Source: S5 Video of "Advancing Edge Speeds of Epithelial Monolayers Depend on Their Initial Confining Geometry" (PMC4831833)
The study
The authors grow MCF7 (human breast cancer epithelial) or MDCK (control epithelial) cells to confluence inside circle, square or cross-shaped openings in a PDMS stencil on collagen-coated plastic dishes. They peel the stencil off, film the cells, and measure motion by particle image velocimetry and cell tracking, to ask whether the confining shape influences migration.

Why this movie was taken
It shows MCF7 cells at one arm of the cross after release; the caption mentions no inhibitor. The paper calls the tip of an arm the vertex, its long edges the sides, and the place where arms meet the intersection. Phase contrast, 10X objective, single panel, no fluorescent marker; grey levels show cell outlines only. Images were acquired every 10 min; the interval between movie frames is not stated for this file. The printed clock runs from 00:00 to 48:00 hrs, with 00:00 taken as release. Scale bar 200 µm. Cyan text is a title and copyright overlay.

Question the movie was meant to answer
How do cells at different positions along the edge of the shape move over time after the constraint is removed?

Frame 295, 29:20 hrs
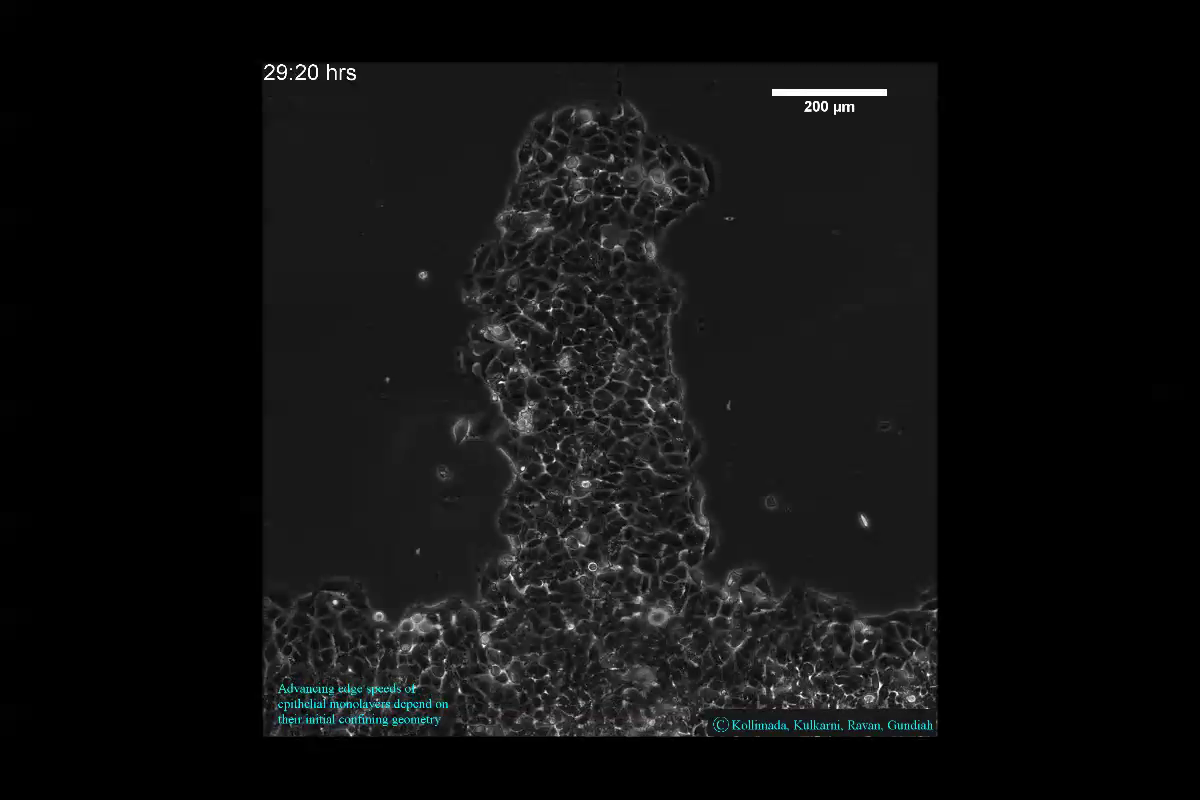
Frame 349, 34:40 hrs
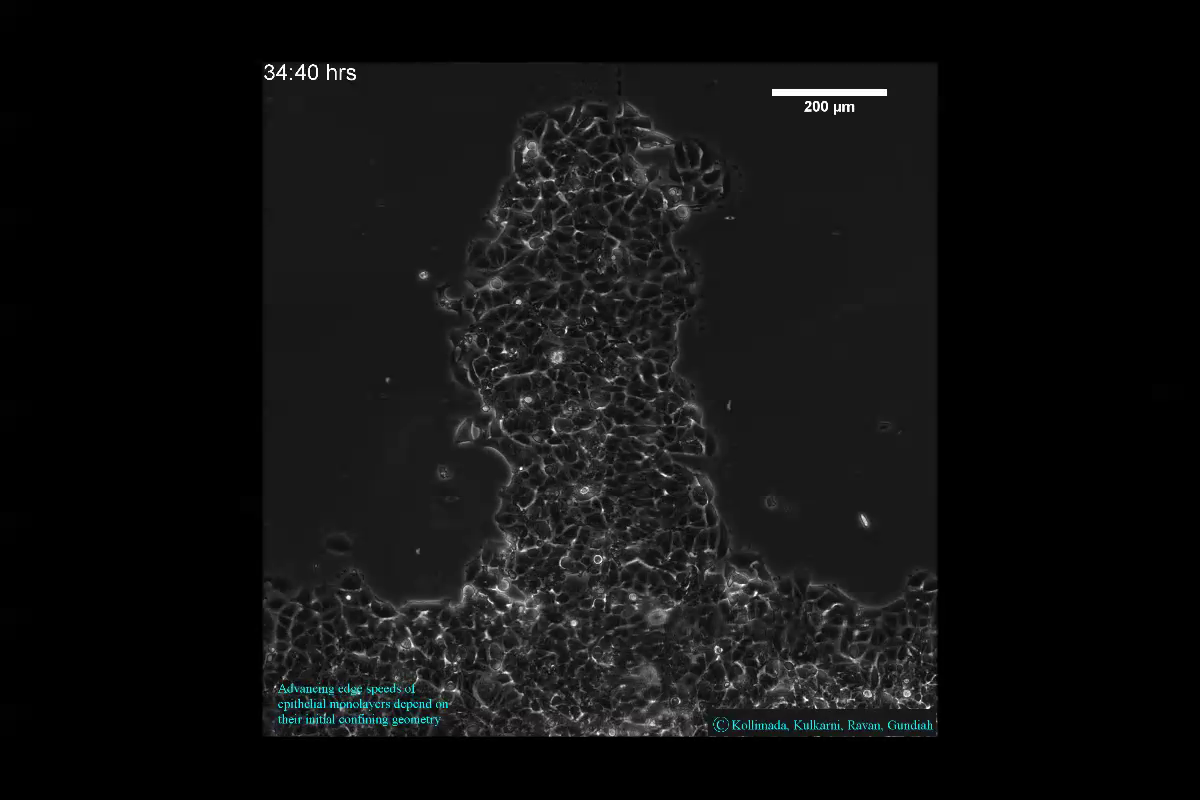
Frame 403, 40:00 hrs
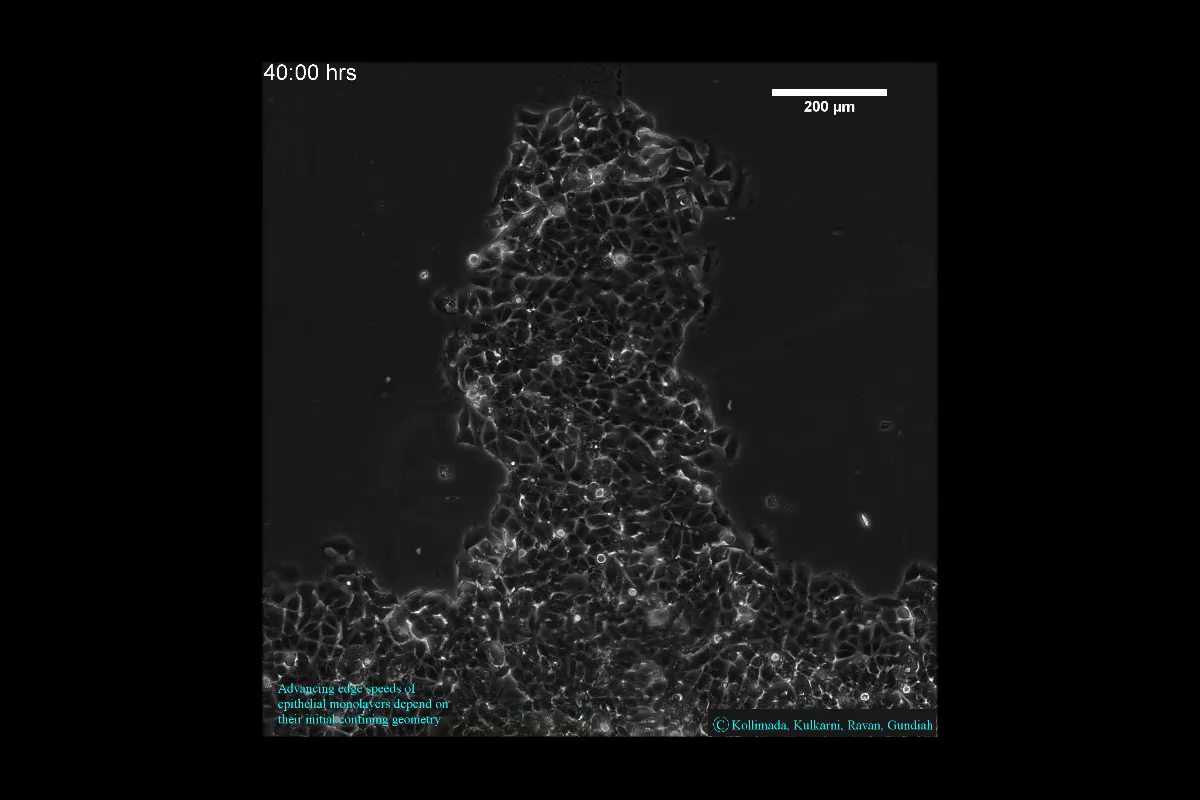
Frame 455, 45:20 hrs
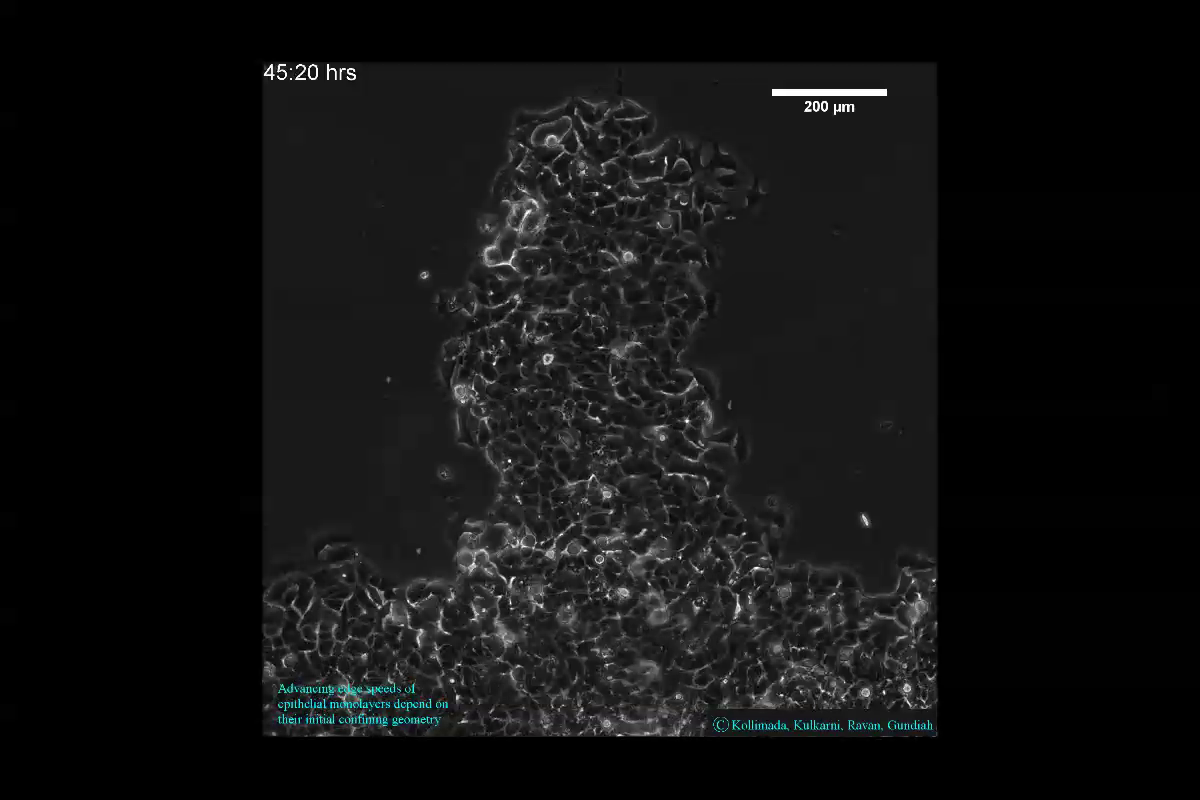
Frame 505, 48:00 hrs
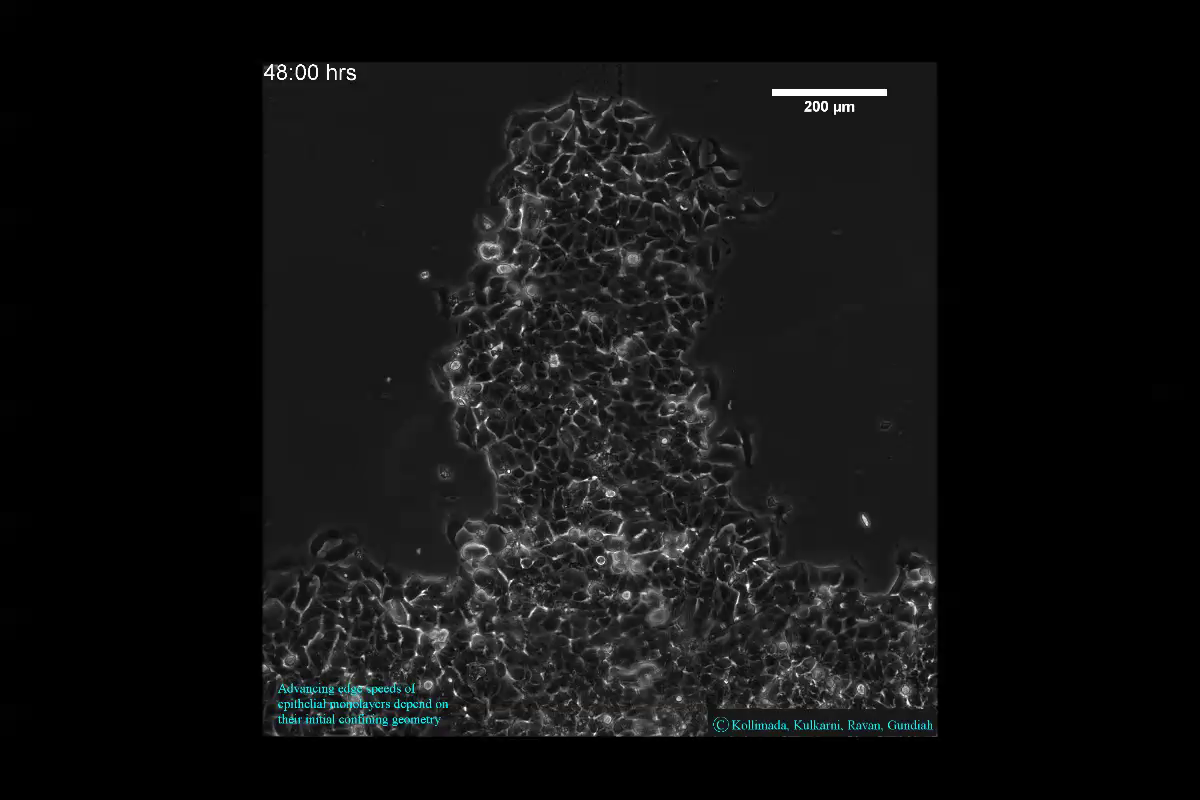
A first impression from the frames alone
A long chain of bright-bordered cells appears across the arm within one clock step, then collapses into a compact cluster at the left margin. Seen: at 37:20 the region is an ordinary polygonal mesh. At 40:00 an interrupted chain of bright, stretched cells, roughly 300 µm or more long, runs from the drawn-back left border toward the opposite lobe. By 42:40 the brightness is concentrated in a thick-bordered cluster at the left margin, which largely flattens by 48:00. Inference: this could be a transient supracellular contraction or tension line linking two borders, followed by local failure of adhesion and recoil. Alternatives are a fold, local crowding, or several cells rounding for division or death. The notes describe the local cluster but not how far across the arm the chain reached.

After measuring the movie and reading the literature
Brief bright diagonal line across a cell sheet
In one image out of 19 (at 40 h) a spreading sheet of breast-cancer cells shows an unusually bright diagonal row of rounded and stretched cells about 0.3 mm long; in the next image, 2 h 40 min later, a bright clump stands at its left end, and what links the two, or causes the row, could not be tested.

The cause of this event cannot be tested here: the file holds 19 images, one per 2 h 40 min, with no force or myosin signal. What follows concerns one row, in one image, of one culture.

The row is real. A free search for the brightest long path found it at 40:00, about 313 µm long, at a cost of 0.150; none of 35 other images, from this movie and four others, went below 0.215. Borders along it are more aligned than at 37:20. Focus, exposure and drift were steady. A cruder straight-box scan did not pick it out.

Enlarged, the row is a mixture: separate round bright cells, a large pale cell, bright cells of the lobe and, at the left, long stretched borders. It has eight bright segments. Several parts seem present at 37:20, so the region was not an ordinary mesh, though identity between images is by eye. The left border moved little in 9 of 11 rows. In the next image the left third is brighter and the rest dimmer. The clump exists, but that the row collapsed into it is not seen, and it persists to 48:00.

A line contracting across its width should draw in its flanks. Matched patches do not close in, and an artificial closing of 2 px was recovered. This is a limited test: 26 and 43 of 148 windows matched, far fewer than in most controls. One result goes the other way. Along the row, two of three flanking bands shorten slightly while it appears and lengthen afterwards, as contraction and release would do; the nearest lower band does not, and similar shortening occurs earlier with no row. I therefore keep a tension line at about 25% and prefer, at about 58%, rounded or piled cells that happened to line up with a stretched strip.

No similar row was found in S2, S3, S4 or S8 (24 images), but none films this part of an untreated MCF7 arm. Bright rounded cells and clumps at MCF7 margins were seen in S1, S3 and S4.

The paper does not mention the event. Fig 2 and Fig 3 skip 40:00, Fig 4 averages edge speed in 6 h bins, Fig 5 gives edge tracks without time, and Fig 8 shows no border cable in fixed cells. Sheet tension with retraction is known in mammary cells (PMC3167843), as are rounding and escape from crowding (PMC4696517; PMC7614879). Only the straight row itself is left as new. The original 10 min images would decide: independent brightening favours alignment by chance, simultaneous straightening with shortening along the row favours tension.

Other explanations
1. Transient multicellular tension line, then local release: about 25%. For: straight, aligned, stretched left third, clump at one end next, along-row slopes on two of three flanks. Against: no closing across the row in the matched patches, little border retreat, fading of the right part. Fig 8 shows no border cable in fixed MCF7, which does not test an internal line. Contraction purely along the row, or one that relaxed between images, would pass the test across it.
2. Fold or crowded ridge: about 14%. For: thick bright borders and a lasting lump. Against: same lack of closing. Not tested in depth.
3. Focus, exposure, codec or drift: about 3%. Against: steady brightness, sharpness and debris; parallel bands do not brighten.

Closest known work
Nearest opened, for tension: PMC3167843 (opened, passages): mammary epithelial sheets retract over many cell diameters when contacts are cut, evidence of sheet tension. Differs: enzymatic cutting, no spontaneous bright row.
For rounding: PMC4696517 (opened, passages): MDCK cells round, escape micropillar confinement, divide and return. Differs: single cells, no row. PMC7614879 (opened, passages): MCF10A rounding and respreading; oncogenic Ras gives out-of-plane division and multilayering. Differs: no aligned row.
PMC4831833 (opened, source): same movie, event not described.
PMC4309897 and PMC10112887 (not opened, abstracts): edge cables at gaps; modelled extrusion.
LEFT AS NEW: only the sight of one straight, aligned, bright row 0.3 mm long in an MCF7 arm. Seven searches of titles and abstracts found no such row.

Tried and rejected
A fixed 120 px straight-line scan did not single out 40:00 (z 1.41, below 1.81, 1.70 and 1.68 in the three later images, and exceeded in S3 and S4): this went against the row, but the box is too rigid for a bent path and responds to clumps. Search for S1 as the same region: best NCC 0.39, no control, no match claimed. Large-window matching along the row: a clean synthetic warp was recovered, but most real matches were below the later null limit of 0.55. On-row strain +0.232 (40:00 to 42:40) rests on 8 overlapping windows and is not used. The first flank control lacked realistic decorrelation; a noisier one was run and is still easier than the data.

